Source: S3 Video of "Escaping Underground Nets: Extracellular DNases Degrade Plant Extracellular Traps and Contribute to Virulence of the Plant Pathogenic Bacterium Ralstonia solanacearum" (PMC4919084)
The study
Root border cells are loosely attached cells covering the root tip that secrete a matrix of protein, polysaccharide and DNA. The authors mix border cells collected from pea seedlings with the bacterial wilt pathogen R. solanacearum, and use mutants lacking one or both of its two predicted extracellular DNases, NucA and NucB, to test what these enzymes do in the interaction.

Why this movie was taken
It shows the double nuclease mutant (ΔnucA/B), with no purified enzyme added; companion movies show wild-type bacteria, or the mutant after adding purified NucA or NucB. About 10,000 border cells from 2-day-old pea seedlings were incubated with 10^7 bacteria and filmed 24 h after inoculation. Single panel, transmitted light microscope, 400X, camera on the microscope; no fluorescent marker or DNA stain is mentioned, so DNA is not specifically labelled. No clock or scale bar is visible in the two frames seen; frame interval and real duration are not stated.

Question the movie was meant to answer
How do bacteria lacking both nucleases move and distribute around border cells 24 h after mixing?

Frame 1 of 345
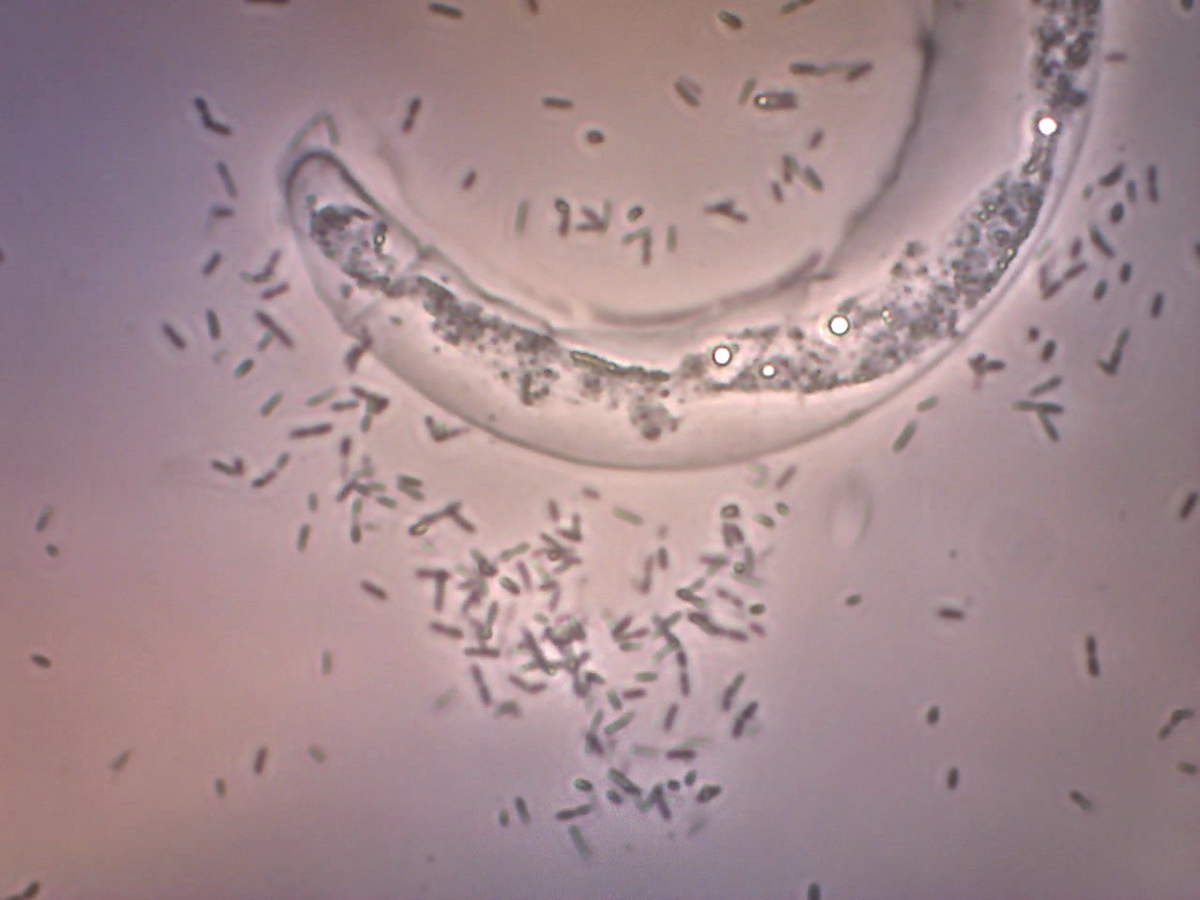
A pea root border cell is surrounded by *Ralstonia solanacearum* that lack both predicted secreted DNases, NucA and NucB. Border cells detach from the root cap and release a mucilage of protein, polysaccharide and DNA. In other work on root tips, DNase treatment weakens their protection against infection, much as DNase frees microbes from the DNA traps of animal neutrophils. If DNA strands help hold bacteria here, mutants unable to cut them should stay caught near the cell, while nuclease-producing bacteria could free themselves.

After 24 h together, the long, curved border cell keeps its wall outline, but its granular contents have drawn away from the outer wall, leaving a clear space. This suggests plasmolysis or a dying protoplast, though without a viability stain I can't say which, or whether the bacteria caused it. Rod-shaped bacteria, many paired or meeting at angles, gather in a loose crowd off the convex side and along the flanks, and are sparser farther out. Most of the crowd sits a short distance from the wall rather than on it, as expected if an extracellular layer holds them. That layer is unseen and its DNA unstained, so mutual adhesion, local growth or settling could also explain the grouping. Whether these cells are held or swimming needs later frames.

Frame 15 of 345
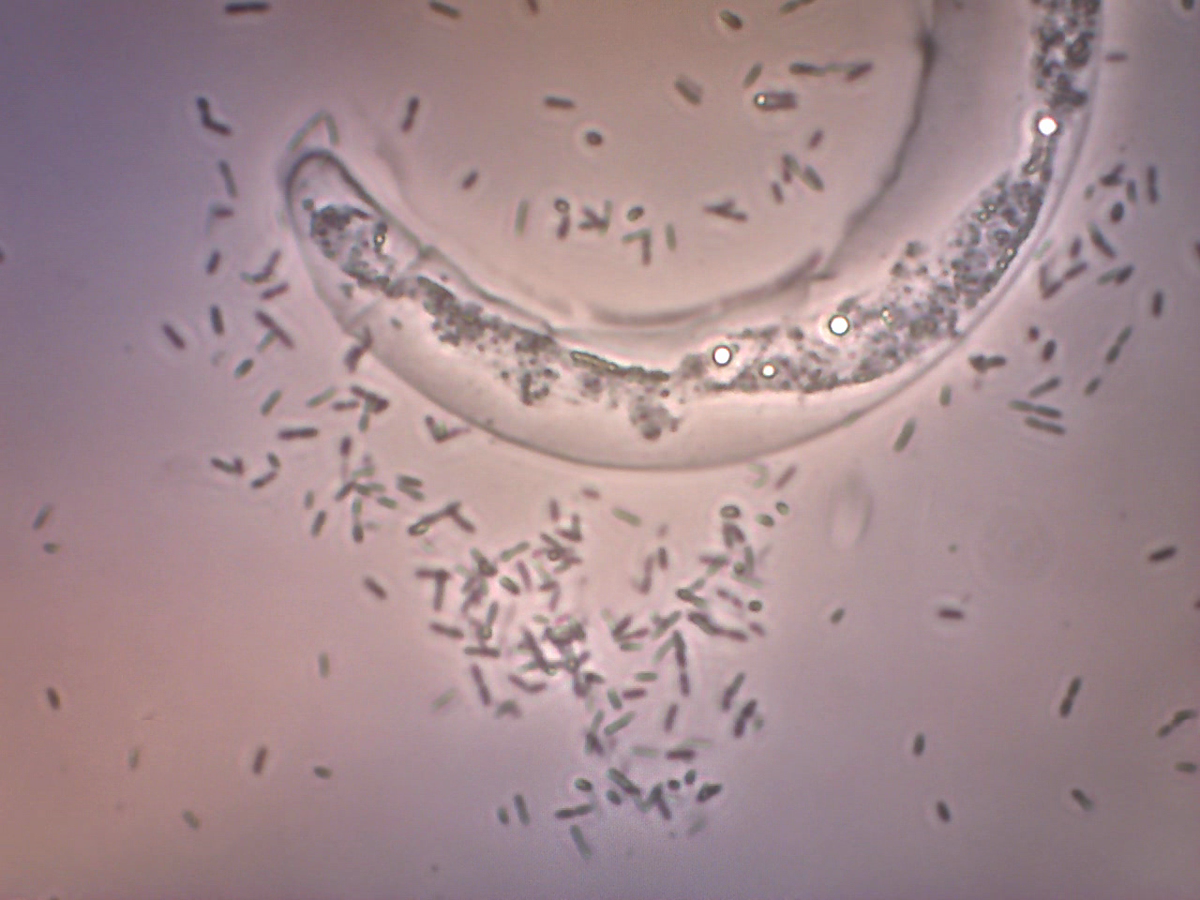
The bacteria now separate into two groups: those near the border cell are held in place, while several farther out drift freely. Almost every rod in the crowd off the convex side keeps its place and its neighbours. Out in the open medium, several lone rods and one dividing or paired rod glide slowly away from the border cell, turning as they go. Their smooth, largely shared direction suggests they are carried by weak flow rather than swimming with flagella.

The crowd keeps its spacing, with gaps between rods, so an unseen matrix probably tethers it, perhaps including DNA these mutants cannot cut. But a few isolated rods far out also stay still, so sticking to the glass could hold some of the crowd too. On the outer flank, a few rods pivot and an angled pair opens and separates, so attachment there is loose.

The border cell's main granular mass and droplets stay put, with no visible streaming, while a small speck in the clear space beside them fades from view, probably drifting out of focus in fluid. This fits a dying or dead protoplast but doesn't prove it.

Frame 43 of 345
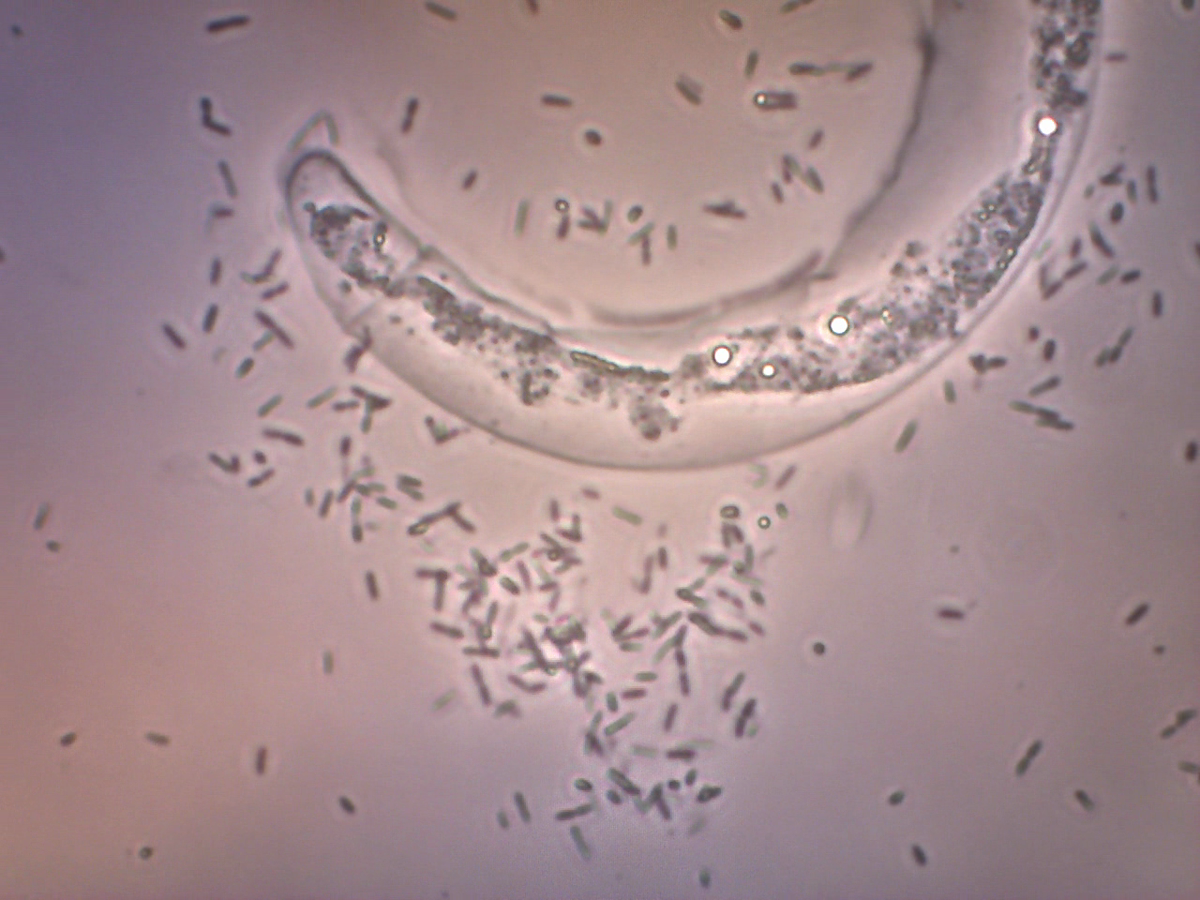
The difference between held and free bacteria persists, and several held ones now look tethered by one end. Beside the outer flank, one of two nearly parallel rods swings round to cross its neighbour while staying in place. A few single rods at the crowd's edges also change angle or tip almost end-on without leaving. A flexible attachment would allow this: Brownian buffeting turns the rod but cannot carry it off. Strands of border cell matrix could form that leash, perhaps with DNA that this mutant cannot cut, though bacterial exopolysaccharide or pili would look the same.

In the open medium, most lone rods keep gliding smoothly and turning, and new ones enter the field. Beyond the crowd on one side their paths run parallel, but on the other they diverge, so a single uniform current is too simple. None shows the darting of flagellar swimming. A rod fixed among these drifters again suggests sticking to glass.

No clear mass capture or escape occurs, but on the rounded-tip flank one loose rod moves about a body length inward, toward a cluster. The border cell's granular mass stays still, while specks in its clear space drift slightly.

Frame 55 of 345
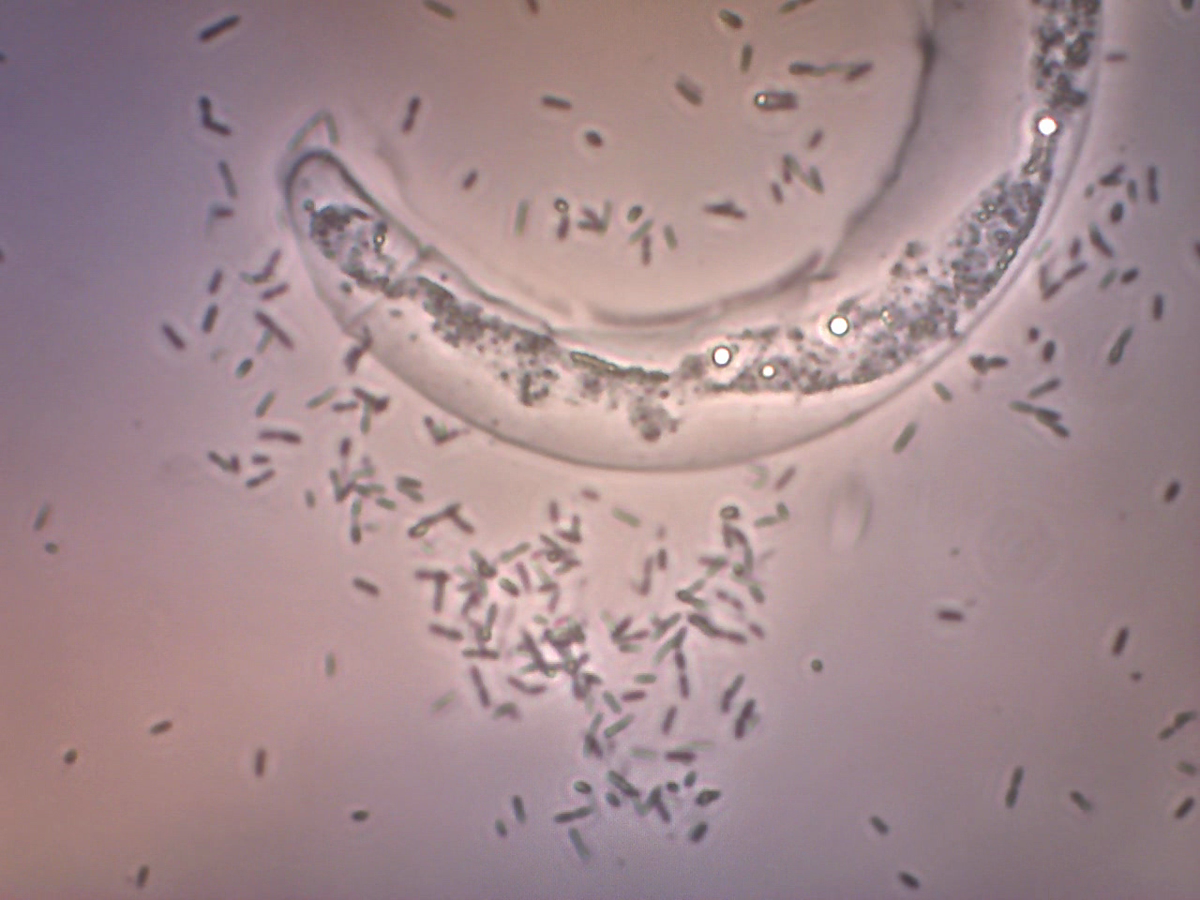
Two free mutants meet held ones in this interval, one inside the rounded-tip flank and one at the crowd's far tip. On the flank, the loose rod that was moving inward reaches a cluster and comes to rest against one of its rods in a V, so it has at least temporarily joined. At the far tip, a rod that came in from the open medium glides up to a blurred, stationary rod and overlaps it; whether it sticks is open.

Two other rods behave as if anchored at one point. At the crowd's inner edge, a rod standing end-on tips flat early on and then stays put. At its outer edge, a lone rod swings from upright to nearly level without moving off. Thermal jostling of a cell on a short, flexible leash would look like this. The leash could be matrix containing DNA that these mutants cannot cut, or the bacterium's own pili or polysaccharide.

In the open medium on one side, several rods glide about one body length along nearly parallel paths, again as if carried by flow, past two rods that barely move, so glass adhesion still matters. The border cell's granular mass is unchanged.

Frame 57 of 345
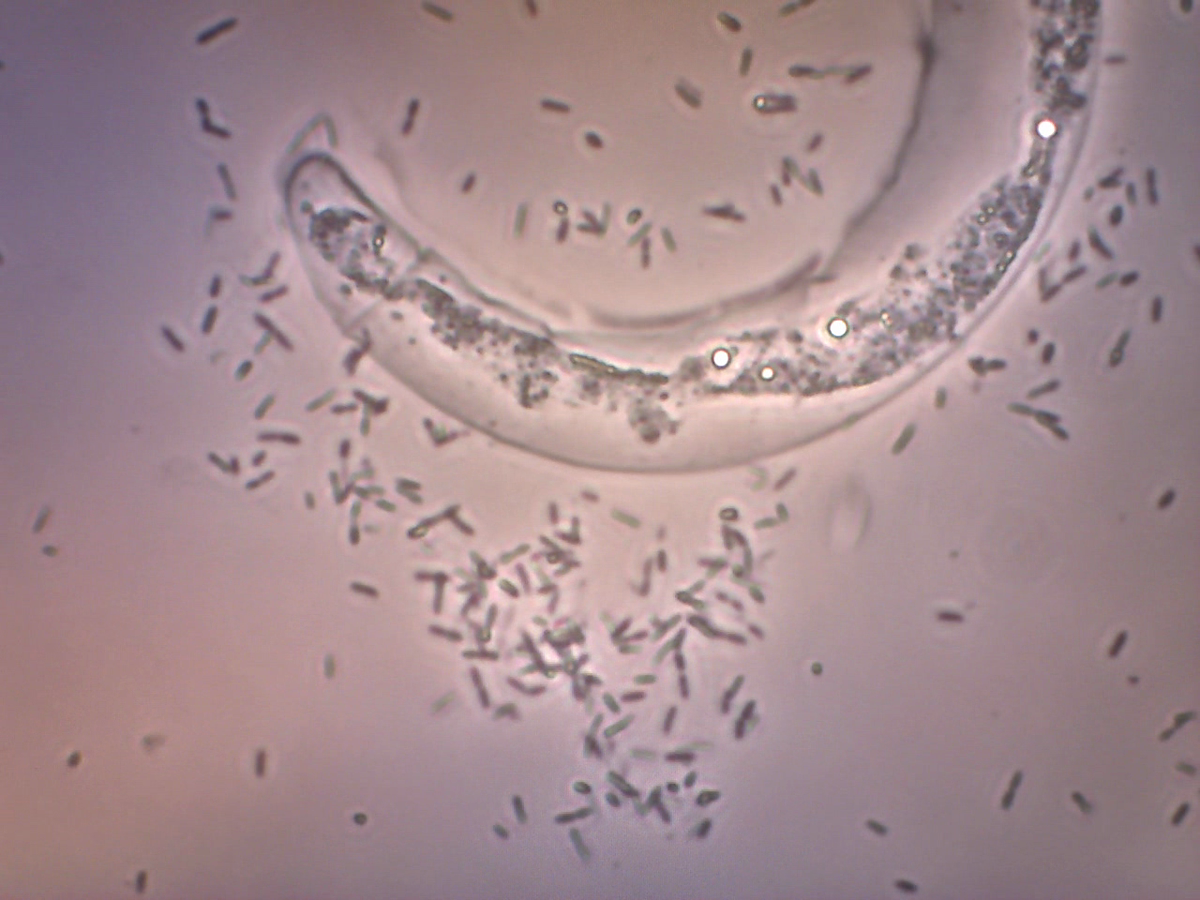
The held bacteria stay held over this very short interval, including those inside the border cell's curve. There, scattered rods and small groups keep both their positions and their angles. The cell could shelter this pocket from flow, but shelter alone would not stop Brownian turning, so these rods are probably attached to matrix or glass. The main crowd off the convex side also keeps its neighbours.

Several free bacteria continue to shift slightly and turn. Well outside the crowd, one lone rod jumps about half its length and blurs, so it has probably tipped or changed depth. It is unlike the drifters: it has stayed within about a body length of one spot since the start while another rod drifts by, as a cell on a long leash would. Beside the outer flank, a small rod swings more upright with little displacement, which fits a loose anchor but could be free rotation.

The border cell shows no streaming, and I see no capture or escape.

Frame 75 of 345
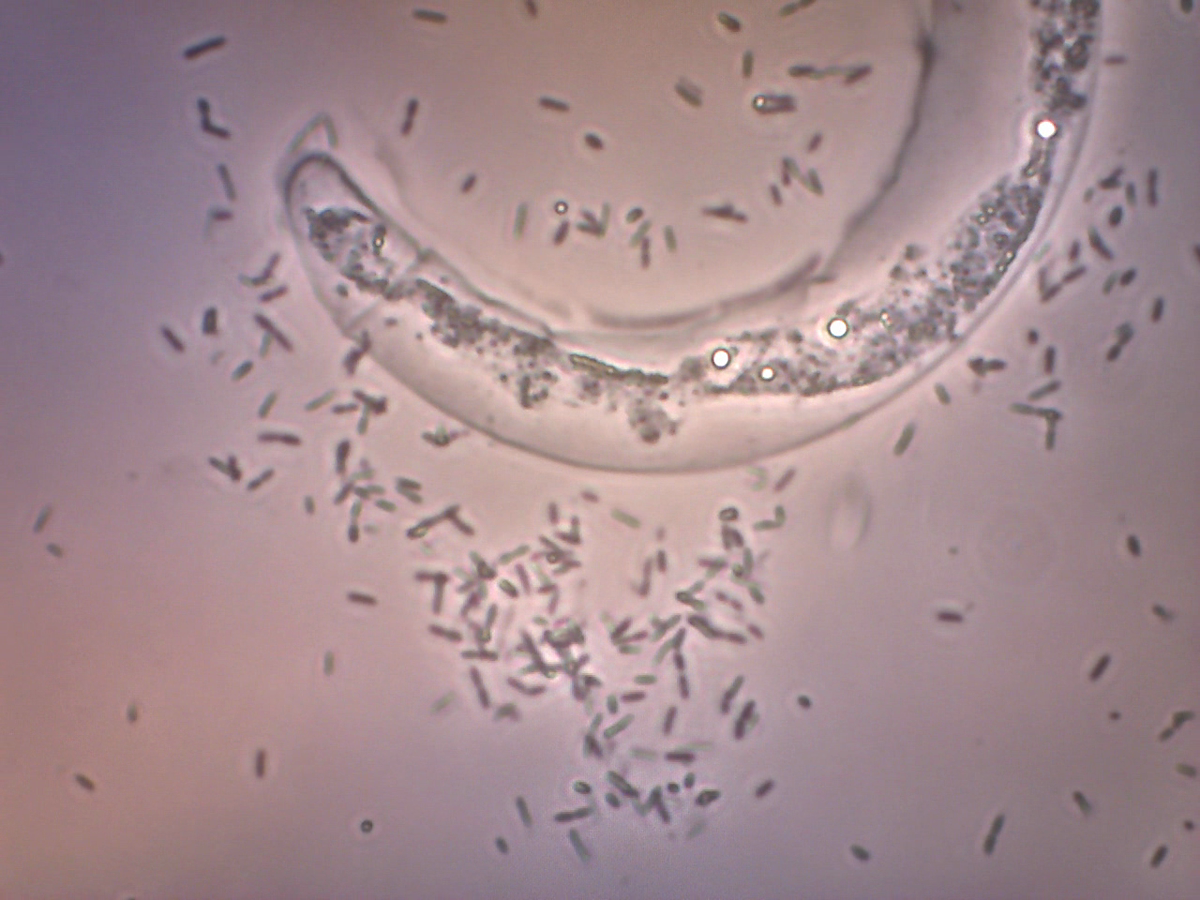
The held bacteria are still confined but not rigidly stuck, and a visiting rod touches the crowd without being caught. Near the outer flank, a rod in a touching trio swings steadily about its contact point until it stands almost at right angles to its neighbour, then holds there. Its near end stays in place, so that end is probably anchored by adhesion to its neighbour or by matrix, with or without DNA.

At the crowd's far tip, the rod that came in from the open medium slides off the blurred rod it had overlapped, skirts the outermost tip rod and moves about two body lengths out. It is a visitor passing through, not a crowd member escaping. Its path runs roughly against the drift of lone bacteria nearby, so that flow alone doesn't explain it; Brownian motion, a local eddy or slow swimming could.

On the rounded-tip flank, the rod that had joined a cluster moves about a body length farther inward, from one held rod to the next. Drifters in the open medium still move on parallel paths past two fixed rods. The rest of the crowd and the border cell's granular mass are essentially unchanged.

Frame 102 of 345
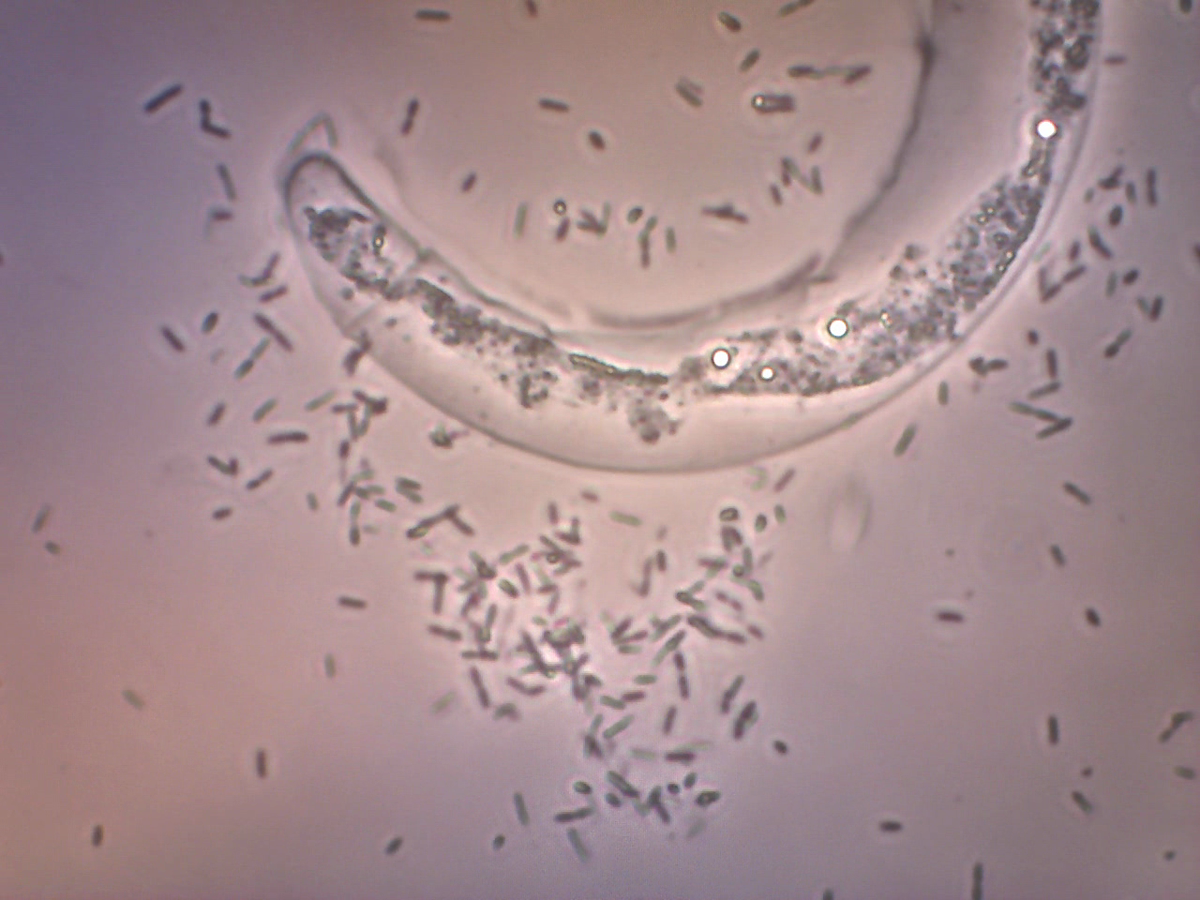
The visiting mutant that brushed the crowd's far tip keeps going, travelling about four body lengths into open medium on a nearly straight path. Its brief contact did not hold it. Its steady course favours a local current or slow swimming over Brownian motion alone; a nearby small round cell creeps another way.

On the rounded-tip flank, loose rods exchange places. One free rod slides off a fixed upright rod and moves about two body lengths along the flank, and a small rod that had nestled against a V-shaped pair slips out by about one. Meanwhile the rod working its way inward reaches the cluster beside the border cell's wall and stays among its rods, the clearest entry so far.

Beyond the crowd, two lone rods pass in nearly opposite directions, while their neighbours drift mostly one way. Flow that differs with depth could do this, as could weak swimming by one.

Most of the crowd keeps its neighbours. The hinged rod on the outer flank swings again, closing its right angle to a narrow V without leaving, which supports a flexible anchor, whether matrix DNA, polysaccharide or pili. Bacteria inside the curve stay almost fixed, and the border cell's granular mass remains still.

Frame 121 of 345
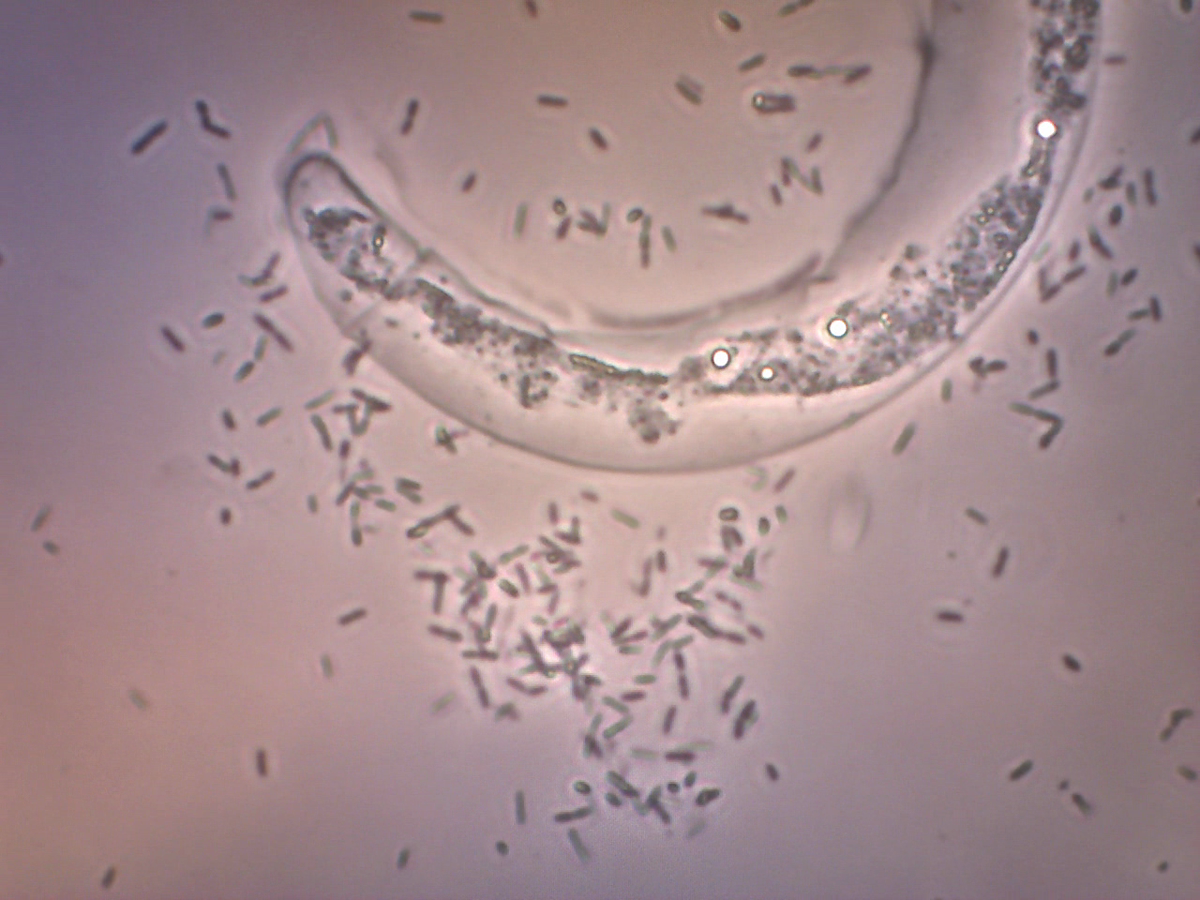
The free mutants still move independently while the crowd holds. Beyond the crowd, two lone rods pass within about a body length of each other without sticking, one heading outward and the other back toward the border cell's wall. Both also shift sideways toward the crowd, while another rod beside them stays fixed. One current cannot carry both this way; flow that varies with depth, or weak swimming, could. The visitor that had brushed the far tip continues outward and leaves the field.

The hinged rod on the outer flank turns through more than a right angle with its centre nearly still. That supports confinement, but the pivot may not be at its end, as I had assumed.

Near the border cell's rounded tip, a loose rod has moved about a body length inward and now stands steeply beside a cluster. It may be joining, but whether it stays will show. The rest of the crowd and the border cell's granular mass are unchanged.

